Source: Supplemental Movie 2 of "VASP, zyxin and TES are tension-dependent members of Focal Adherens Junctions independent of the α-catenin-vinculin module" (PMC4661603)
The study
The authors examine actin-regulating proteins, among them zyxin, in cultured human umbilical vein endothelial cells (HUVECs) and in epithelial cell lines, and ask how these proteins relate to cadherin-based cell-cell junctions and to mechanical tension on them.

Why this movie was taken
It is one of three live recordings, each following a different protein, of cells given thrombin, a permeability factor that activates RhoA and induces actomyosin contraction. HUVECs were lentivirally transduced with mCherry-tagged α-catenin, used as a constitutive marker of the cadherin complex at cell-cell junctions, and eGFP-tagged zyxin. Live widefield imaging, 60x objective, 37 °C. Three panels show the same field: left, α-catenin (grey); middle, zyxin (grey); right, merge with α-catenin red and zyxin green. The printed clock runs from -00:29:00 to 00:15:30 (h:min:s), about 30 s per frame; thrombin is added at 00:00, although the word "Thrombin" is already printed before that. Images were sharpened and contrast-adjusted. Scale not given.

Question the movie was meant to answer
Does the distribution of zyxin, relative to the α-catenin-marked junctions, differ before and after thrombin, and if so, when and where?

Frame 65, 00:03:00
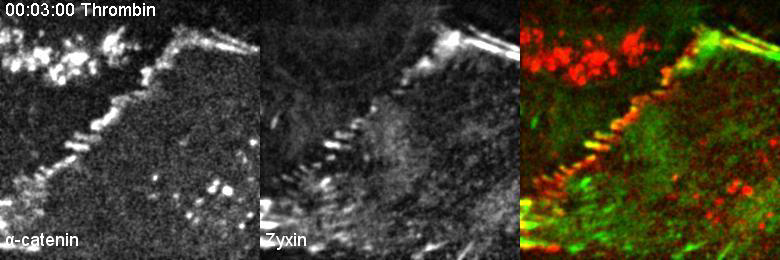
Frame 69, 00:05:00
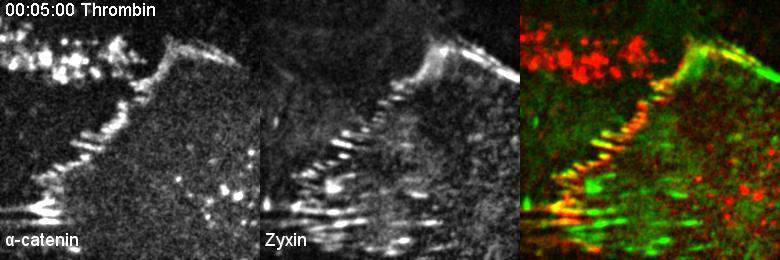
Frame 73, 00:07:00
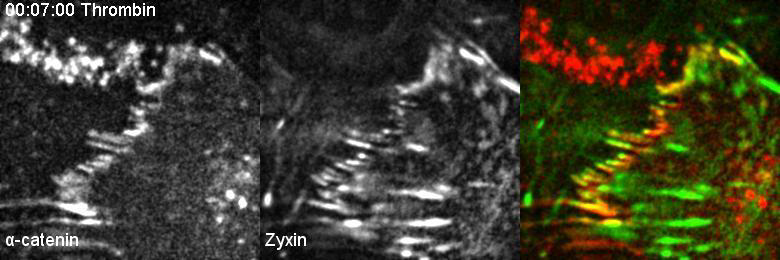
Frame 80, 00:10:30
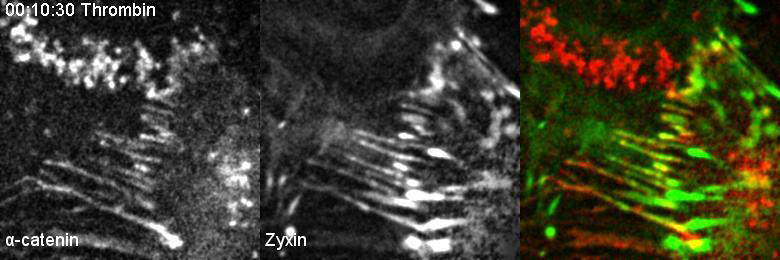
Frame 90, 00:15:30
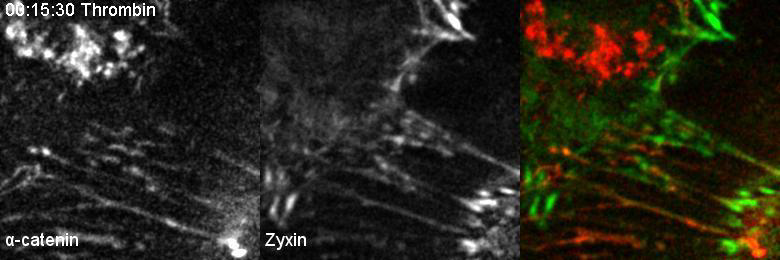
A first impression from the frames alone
Ordered gradient along strands: α-catenin-dominated far end, mixed middle, zyxin-dominated end at the neighbour. Frames: between 09:00 and 12:30 several strands, not only the lowest one measured in the notes, go from α-catenin-rich through mixed to zyxin-rich toward the neighbour, and some seem to run into zyxin-only streaks. Inference: each strand may combine a cadherin tether with an actin bundle belonging mostly to the neighbour, so the zyxin reports which cell pulls. A steady force should be equal along an unsupported strand, so a gradient suggests side attachments, missing actin in the far part, or overlap with focal adhesions near the neighbour.

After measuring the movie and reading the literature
Zyxin is uneven along one stretched junction strand
As a blood-vessel-lining cell pulls away from its neighbour, one of five strands measured between them keeps more of the tension-linked protein zyxin, relative to the junction protein α-catenin, towards the withdrawing cell, whereas the other four are patchy, flat or for several minutes ordered the other way.

The tests that would show the cause cannot be run on this movie: there is no actin label, no focal adhesion label, and zyxin streaks lie on both sides of the junction. What can be tested is the pattern, and it is narrower than reported.

When thrombin makes one endothelial cell contract, its junction is drawn out into parallel strands. The first reader saw several going from α-catenin through mixed to zyxin towards the retracting cell. Of five strands or strand groups measured, one holds that order. On the second long strand the zyxin/α-catenin ratio rises towards the neighbour in 8 of 8 frames, by 0.64 to 1.65 log2 units, under every channel shift. When the chosen ends are also varied, 7 of 8 frames stay clear of zero. With zyxin-only patches masked, 3 of 4 frames remain clear and frame 80 does not.

The other four do not follow. The lowest strand changes sign between frames and ends beside separate zyxin streaks. The first upper strand has the opposite order in 12 of 12 frames from 70 to 81, clearly in 9, and the claimed order only at 82-83; its early frames are heavily saturated. The second upper strand has no clear order in 9 of 10 frames, and the middle strands have none that is consistent. Opposite orders in the same frames exclude a global colour shift.

So some of the apparent zyxin-only ends are probably two structures side by side, junction strand and focal adhesion (inference). What remains is separation of zyxin from the cadherin complex inside an elongated focal adherens junction. The idea that zyxin reports which cell pulls is untested, and the reversed strand beside the same retracting cell counts against its simple form.

Repetition is not established: one VASP strand is similar in 3 of 4 frames, while three short VASP junctions and three in the other zyxin movie vary in sign.

The paper's Fig 3C stops at 7.5 min. Its super-resolution data show no zyxin/α-catenin correlation and no apparent linear order, and its model places zyxin on the actin side. The nearest outside work, PMC4947187, gives such junctions a front and a tail under unequal pulling. What is left as new is one live strand with a lasting zyxin gradient, a modest case of a known kind. The possible reversal, on one of two upper strands, is only a lead.

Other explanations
A. Overlap with focal adhesions near the neighbour. For: separate zyxin streaks lie in the neighbour before the strands reach them; masking lowers second-strand f80 from +1.43 to +0.64 and lowest-strand f84 from +0.90 to +0.46. Against as sole cause: second strand at f82 and f84, nothing masked. Contributes about 50%; sole cause about 20%. Paxillin test not possible.
B. Zyxin reports which cell pulls, on a neighbour-owned actin bundle. For: second strand; late first upper strand. Against: first upper strand is reversed beside the same retracting cell for 9 clear frames; zyxin streaks lie on both sides. About 20%. Mosaic test not possible.
C. Remnant cadherin at the trailing tip. For: bright α-catenin far tips on the long strands. Against: the first upper strand's far tip is zyxin-rich for minutes. About 30%.
D. Channel misregistration or time lag. Against: offset at most 1 px, opposite signs in the same frames. About 3%.
E. Display scaling or saturation. The second strand has 0-2% saturated path pixels; the first upper strand up to 50%. About 7% for the former, about 20% for the size of the latter's effect.
Percentages overlap because several can act together.

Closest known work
Nearest outside the source: PMC4947187 (passages opened). Same: HUVEC FAJs under unbalanced pulling have a front on the pulling side and a trailing end; pacsin2 marks the tail, and new α-catenin appears at the front and moves to the tail. Differs: no zyxin in the passages returned; vinculin distribution is compared to that of VE-cadherin.
PMC4661603 (source, opened): same zyxin/α-catenin separation in FAJs; no ordered live gradient.
PMC2845098 (part opened): junction fingers left by a retracting border, joined to stress fibres and distinct from focal adhesions; no zyxin gradient in the part read.
PMC3749209 (abstract only): zyxin goes to strained stress-fibre sites.
Left as new: a zyxin/α-catenin gradient held for 8 frames along one live, stretched strand.

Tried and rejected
A uniform gradient over all strands: rejected, 1 of 5. Channel shift as cause: rejected. Adhesion overlap as sole cause: rejected for the second strand at f82 and f84, not for the lowest. Reversal as a general feature of upper strands: not supported, second upper strand flat. Masked analysis of the upper and middle strands was uninformative because the mask removed strand pixels; its f72 upper trace gave a positive value (+2.16), judged a jump to a neighbouring structure, and was replaced by fixed line profiles. Automatic traces of the first upper strand agree in sign with the line profiles at f77, 79, 80 and 82. A check failed on an import.

